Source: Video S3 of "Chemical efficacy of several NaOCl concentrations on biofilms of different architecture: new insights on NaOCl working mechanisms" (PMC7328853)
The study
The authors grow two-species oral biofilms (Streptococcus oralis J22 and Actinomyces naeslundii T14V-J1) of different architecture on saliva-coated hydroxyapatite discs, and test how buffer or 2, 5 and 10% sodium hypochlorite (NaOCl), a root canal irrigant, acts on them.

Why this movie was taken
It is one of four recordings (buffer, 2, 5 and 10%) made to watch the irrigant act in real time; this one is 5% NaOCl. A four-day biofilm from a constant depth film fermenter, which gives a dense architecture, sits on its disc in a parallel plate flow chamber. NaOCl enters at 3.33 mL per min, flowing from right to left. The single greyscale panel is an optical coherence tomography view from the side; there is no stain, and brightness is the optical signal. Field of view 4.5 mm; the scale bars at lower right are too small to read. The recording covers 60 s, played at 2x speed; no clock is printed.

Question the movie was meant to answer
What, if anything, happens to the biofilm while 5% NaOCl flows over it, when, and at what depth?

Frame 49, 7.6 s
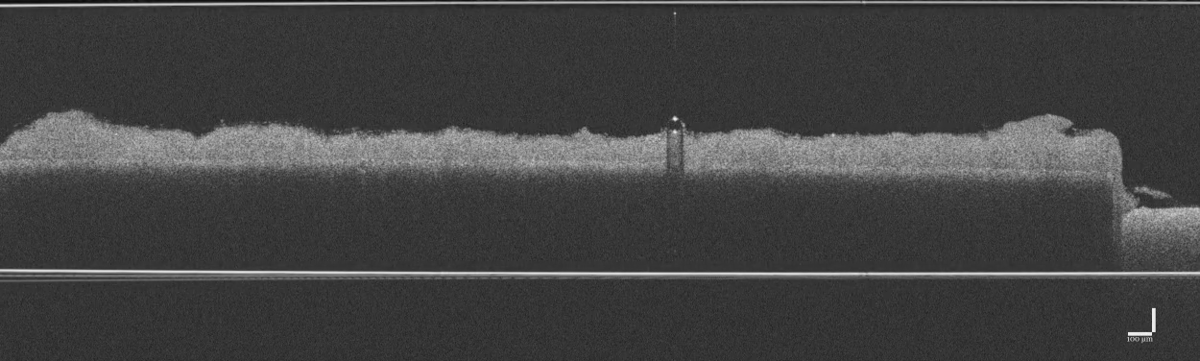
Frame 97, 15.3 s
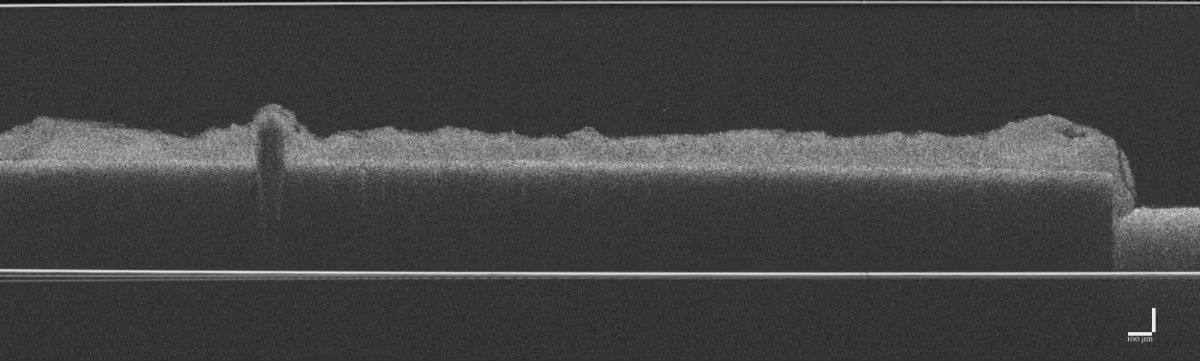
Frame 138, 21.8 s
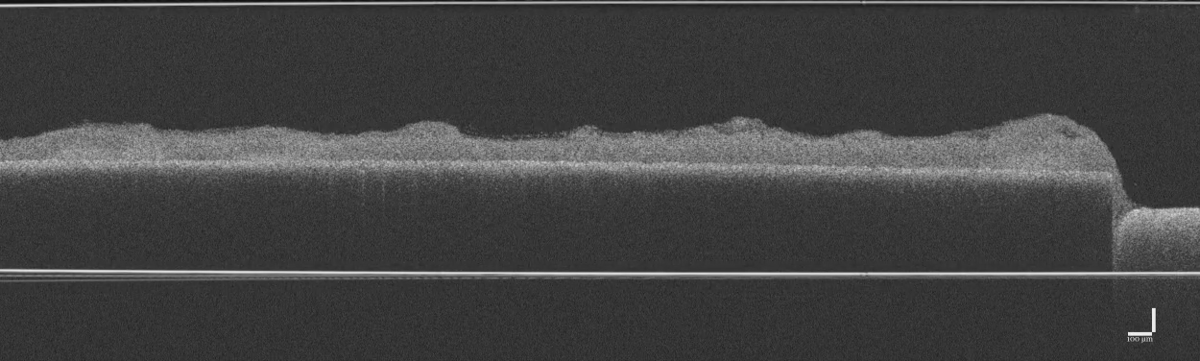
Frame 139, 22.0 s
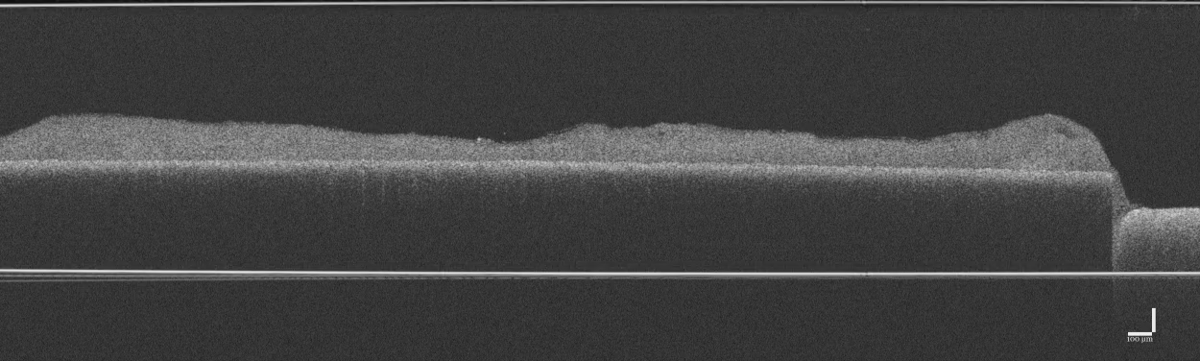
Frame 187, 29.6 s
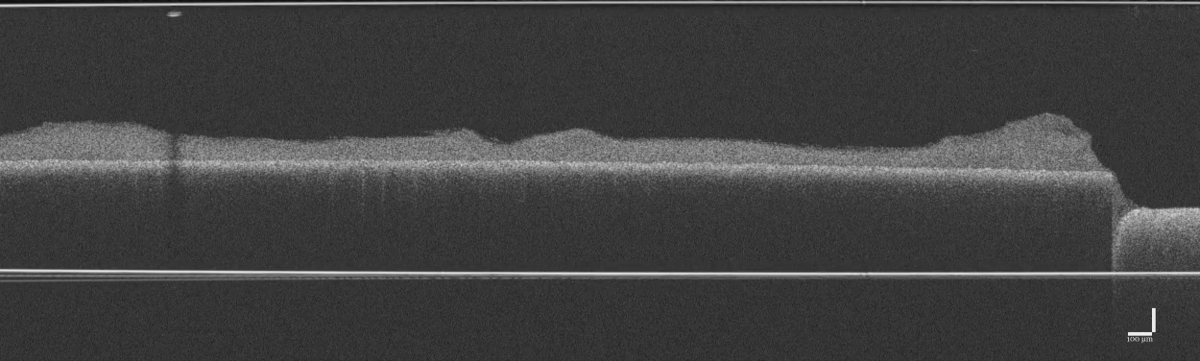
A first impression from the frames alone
The biofilm becomes optically clearer down to the disc before much thickness is lost. Frames: at 0 s the disc line is indistinct. It shows by about 5-7 s, sharpens through 15-22 s, and the biofilm above it looks dimmer and more even, although mean thickness is still near its starting value at 21.8 s. Established: OCT signal reaching a deep reflector rises when overlying material scatters or attenuates less. Inference: oxidant may have lysed cells or loosened matrix through much of the depth within seconds, so chemical change may run well ahead of visible removal. Replacement of the fluid by NaOCl with a different refractive index, or swelling that dilutes scatterers, could also contribute. This bears directly on the depth question, which the thickness record alone does not answer.

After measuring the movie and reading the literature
Bleach clears the biofilm before removing it
In a side-view movie of 5% bleach flowing over a dense mouth-bacteria film, the film became optically clearer from the top downward, so that the disc beneath showed through, before the film got thinner; why the light scattering was lost was not tested.

When 5% hypochlorite flows over this dense biofilm, the layer becomes easier to see through before it becomes thinner. In the continuous first 21.8 s the disc signal makes 75% of its total rise by 17 s, with mean thickness at 1.07 of start, and every one of 14 column blocks shows the rise. The biofilm itself dims from 98 to 72 grey levels above background. Background and a fixed chamber line stay constant, so this is not display scaling, a known hazard of this instrument. Thickness falls only later, after a join between recordings, so the lead time cannot be stated exactly.

The first reader thought change might occur through much of the depth within seconds. The pixels are more ordered. Shallow material dims at about 5 s; material 18 px (68 um) down dims at 13.5 s in 11 of 14 blocks, after first brightening as the layer above clears. At 10 s the deep part is brighter than the shallow part in 13 of 14 blocks. In a simple simulation with one parameter set, uniform clearing could not do this and a descending front could. Early appearance of the disc therefore does not show that the base had been reached.

Among the other movies, buffer changes nothing (at most 1.7 grey levels). At 10% the depth gradient reverses in 5 of 5 blocks after a steady baseline, but the deep part was not seen to clear before the recording break. At 2% the reversal is weak (6 of 8 blocks at its best fixed time, 2 of 8 by 24 s), and an attenuation estimate is out of order with depth at both 2% and 10%. Clearing before thinning is shown only at 5%.

What the lost scattering means is untested. Oxidative loosening, lysis and dilution fit best, at about 65%. Index matching by the salt is the serious rival: it too would enter from the top, be missing in buffer and rise with dose, as dimming did before the breaks. That 2% later dims as far as 5% speaks against it, weakly, since display offsets differ and a break intervenes. No index-matched control exists. There is one sample per concentration, and the stated frame rate does not match the file.

The source paper treats low grey as 'disrupted' biofilm and disruption as forerunner of dissolution, at end points only; the videos serve for bubbles and removal. PMC9325035 measures the disrupted fraction in real time, including volume gain at 2%. The principle is known; what remains is the top-down order and the disc showing through before thinning, in one 5% recording.

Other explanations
1) Refractive-index matching by NaOCl/NaCl diffusing in (about 20% as main cause). For: also top-down, seconds-scale and absent in buffer; dimming is ordered by dose before the breaks (2%: -18 grey at 22.8 s; 5%: -26 at 20.1 s) and largest at 10% (about -50, after a break). Against: 2% later reaches -27 to -28 (by 37 s, across a break), more than a proportional index effect would suggest. This comparison is weak, as display offsets differ between movies (background 46, 54, 52). At 5% the support moved about 1.3-1.5 px shallower, not deeper as a higher-index fluid would give, so index arrival is unclear there.
2) Swelling that dilutes scatterers (under 10% alone). Thickness +9% is small beside a local attenuation estimate falling to about 0.23-0.36 of start at 5% below the first rows (depends on an assumed dB/grey). Part of the +9% is disc motion (edge up about 2 px).
3) Uniform clearing of the whole layer (about 10%; higher for 2%). Against: gradient reversal at 5% and 10%; at 2% the reversal is barely positive, so uniform clearing is not excluded there.
4) Display scaling, focus or drift (under 3%). Constant background and fixed line; unchanged buffer movie. Disc moves 1-9 px, but the gradient test used depths from the surface.
5) Thinning alone (under 3% at 5%). Disc signal rose 75% with no thickness loss.

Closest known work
Nearest, PMC9325035 (opened): same bacteria and fermenter model on dentine, real-time OCT under flow for 8 min. Same: the low-grey 'disrupted' fraction grows with time (5%: 42.8 -> 88.1% by 180 s; 2%: 31.8 -> 52.4%), while total biofilm at 2% reaches 125%, i.e. loss of grey without loss of volume. Differs: thresholded areas binned to 30 s; no depth-resolved front or disc signal in the passages I read; at 5% total biofilm there was below start at every time measured. Left as new: the top-down order at 5% and disc visibility rising before thinning.
PMC7328852 (opened by passages): 2% NaOCl static; low grey = easily detached layer; deeper layers 'transit to a disrupted state'. End points only.
PMC6611762 (opened by passages): re-scaled OCT intensity rises with bacterial density; auto-scaling can mislead. No NaOCl time course in what I read.
PMC7118361 (abstract only): review of OCT attenuation. PMC7700140 (abstract only): fluorescence time-lapse of disinfectants.
Searches showed no OCT report of a descending clearing front in biofilm under hypochlorite; they cover titles and abstracts of open papers only.

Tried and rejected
Calibrating grey to dB from speckle: background SD of 4 grey implied an impossible range if single-look, so dB is unknown. Depth-resolved attenuation with assumed 0.2 and 0.35 dB/grey: ordered at 5%, but out of order below about 10-14 px at 2% and 10%. Thickness against the fixed disc line at 2% fell in 8 of 8 blocks (30.5 -> 25.2 px) and at 10% in 5 of 5 by 1-3 px before the breaks; at 2% the disc edge sank up to 9 px, so these do not show true thickness and do not support 'clearing first'. Disc signal at 10% did not rise consistently before the break (block fractions -1.64 to 0.3). The maximum-over-time gradient test (14/14, 8/8, 5/5) picks its own best time and is biased, so I rely on fixed-time counts. Square-root versus linear advance was not attempted. Refractive shift as arrival marker is usable only at 10%.

